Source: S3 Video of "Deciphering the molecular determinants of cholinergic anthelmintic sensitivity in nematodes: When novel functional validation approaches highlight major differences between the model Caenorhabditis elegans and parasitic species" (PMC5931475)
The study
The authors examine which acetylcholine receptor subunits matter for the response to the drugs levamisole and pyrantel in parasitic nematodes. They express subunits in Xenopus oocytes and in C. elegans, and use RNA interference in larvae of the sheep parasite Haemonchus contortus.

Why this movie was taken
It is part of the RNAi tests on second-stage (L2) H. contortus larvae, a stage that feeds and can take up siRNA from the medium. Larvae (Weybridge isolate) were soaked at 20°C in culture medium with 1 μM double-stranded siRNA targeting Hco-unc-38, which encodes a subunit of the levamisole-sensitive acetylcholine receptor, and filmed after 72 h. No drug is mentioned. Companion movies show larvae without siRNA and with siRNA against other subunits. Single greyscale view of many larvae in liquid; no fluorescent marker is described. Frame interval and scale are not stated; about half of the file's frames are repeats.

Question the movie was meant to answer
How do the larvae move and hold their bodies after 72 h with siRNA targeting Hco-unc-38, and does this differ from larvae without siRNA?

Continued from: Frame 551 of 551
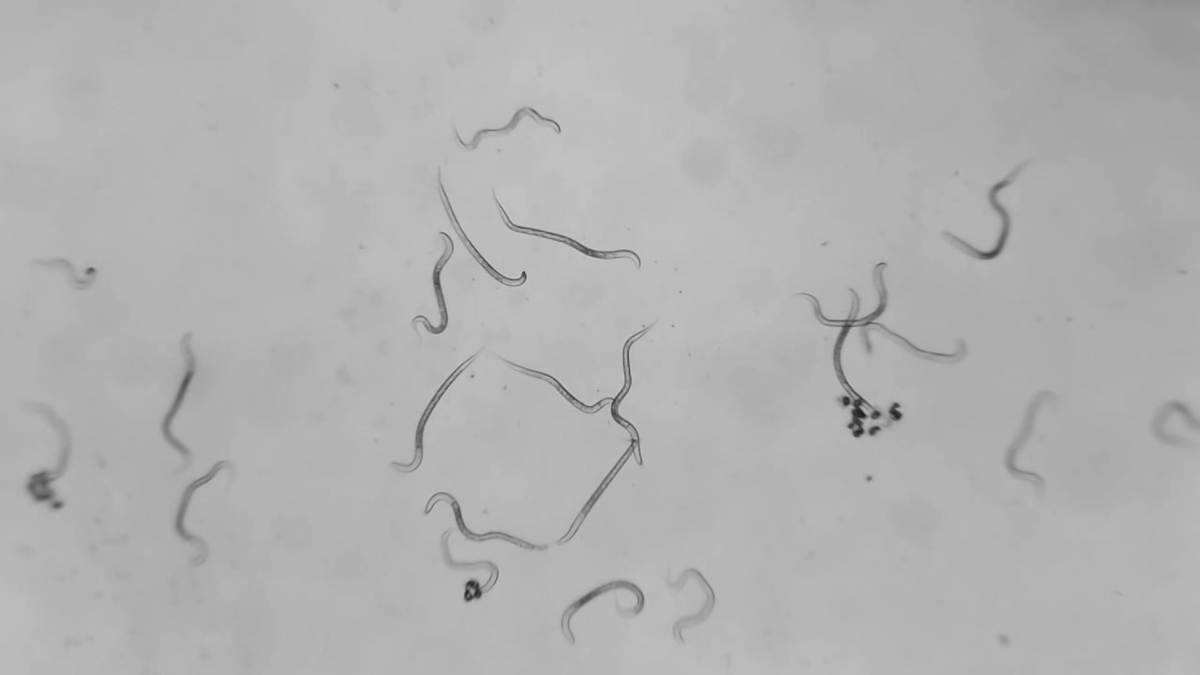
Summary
*H. contortus* L2 larvae bend when motor neurons excite body-wall muscle on one side while the opposite side relaxes. Part of that excitation passes through levamisole-sensitive receptors; both forms rebuilt from *H. contortus* subunits contain UNC-38 and UNC-63, while only one contains ACR-8 (PMC4666645). After 72 h with *Hco-unc-38* siRNA, the larvae still use this machinery, but very unevenly. Throughout, most slowly curl, release or reverse bends at their ends, keep their trunk posture and drift with the debris. One larva, above the ringed one, makes isolated slow cycles of whole-trunk bending (about frames 11–47, 75–103 and 207–235, and two rounds between 341 and 411) that mainly turn it. Another enters from the lower field edge at about frame 187 and alternates rapidly from then on, about 16 frames per cycle. It gains about one body length on the debris by frame 411, a third more by 463 and a little over a third more by 545. It swims in bouts, with near-straight pauses near frames 295–301, 413–419, 466–482 and 523–537. Residual UNC-38 or other acetylcholine receptors probably sustain this activity. Frame interval is unstated, so frequencies cannot be given.

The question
The treated larvae are neither paralysed nor uniformly contracted: most hold straight, hooked, S-shaped or arched postures and slowly bend their ends, and only one of roughly twenty swims steadily. This does differ from the companion movie without siRNA, where most free larvae beat their whole body repeatedly. Comparing each isolated larva's shape with itself eight frames later, clear change (over 15% of its midline displaced after removing drift) occurs in 4% of observations here (627), 53% without siRNA (51), 13% with *unc-63* siRNA (187) and 55% with *acr-8* siRNA (310). At 4 and 16 frames the treated movies for *unc-38* and *unc-63* also stay below the other two. Since *acr-8* larvae stay active, soaking in siRNA does not by itself stop movement. The pattern fits loss of a subunit shared by both receptor forms, whereas larvae without ACR-8 could still assemble one. Limits are real: one movie per condition, few and more magnified untreated larvae, unstated filming rates and no measure of knockdown. Some untreated larvae also hold hooks and barely move.

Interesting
First, the swimmer's cycle (about 16 frames) is close to that of an untreated swimmer (about 18), if both movies run at the same rate. Its rhythm therefore seems normal, and the difference lies in how many larvae engage it. Uneven knockdown is possible; scoring single larvae and then measuring their *Hco-unc-38* mRNA, alongside control-siRNA larvae, would test it.

Second, ends reverse often while some trunks keep their shape, especially the kinked larva, whose mid-body angle stays between about 109° and 127° throughout. Head and trunk circuits may depend differently on UNC-38, although a local cuticle or muscle defect could hold one kink. Tracking curvature along the body in treated and untreated larvae would test the first; polarised-light imaging of muscle and cuticle would test the second.

Third, the swimmer pauses straight and restarts at least four times. The first pause came in open liquid, so debris does not explain all of them. Start–stop control therefore probably persists. Longer recordings, with gentle touch during pauses, could separate resting from failed excitation.

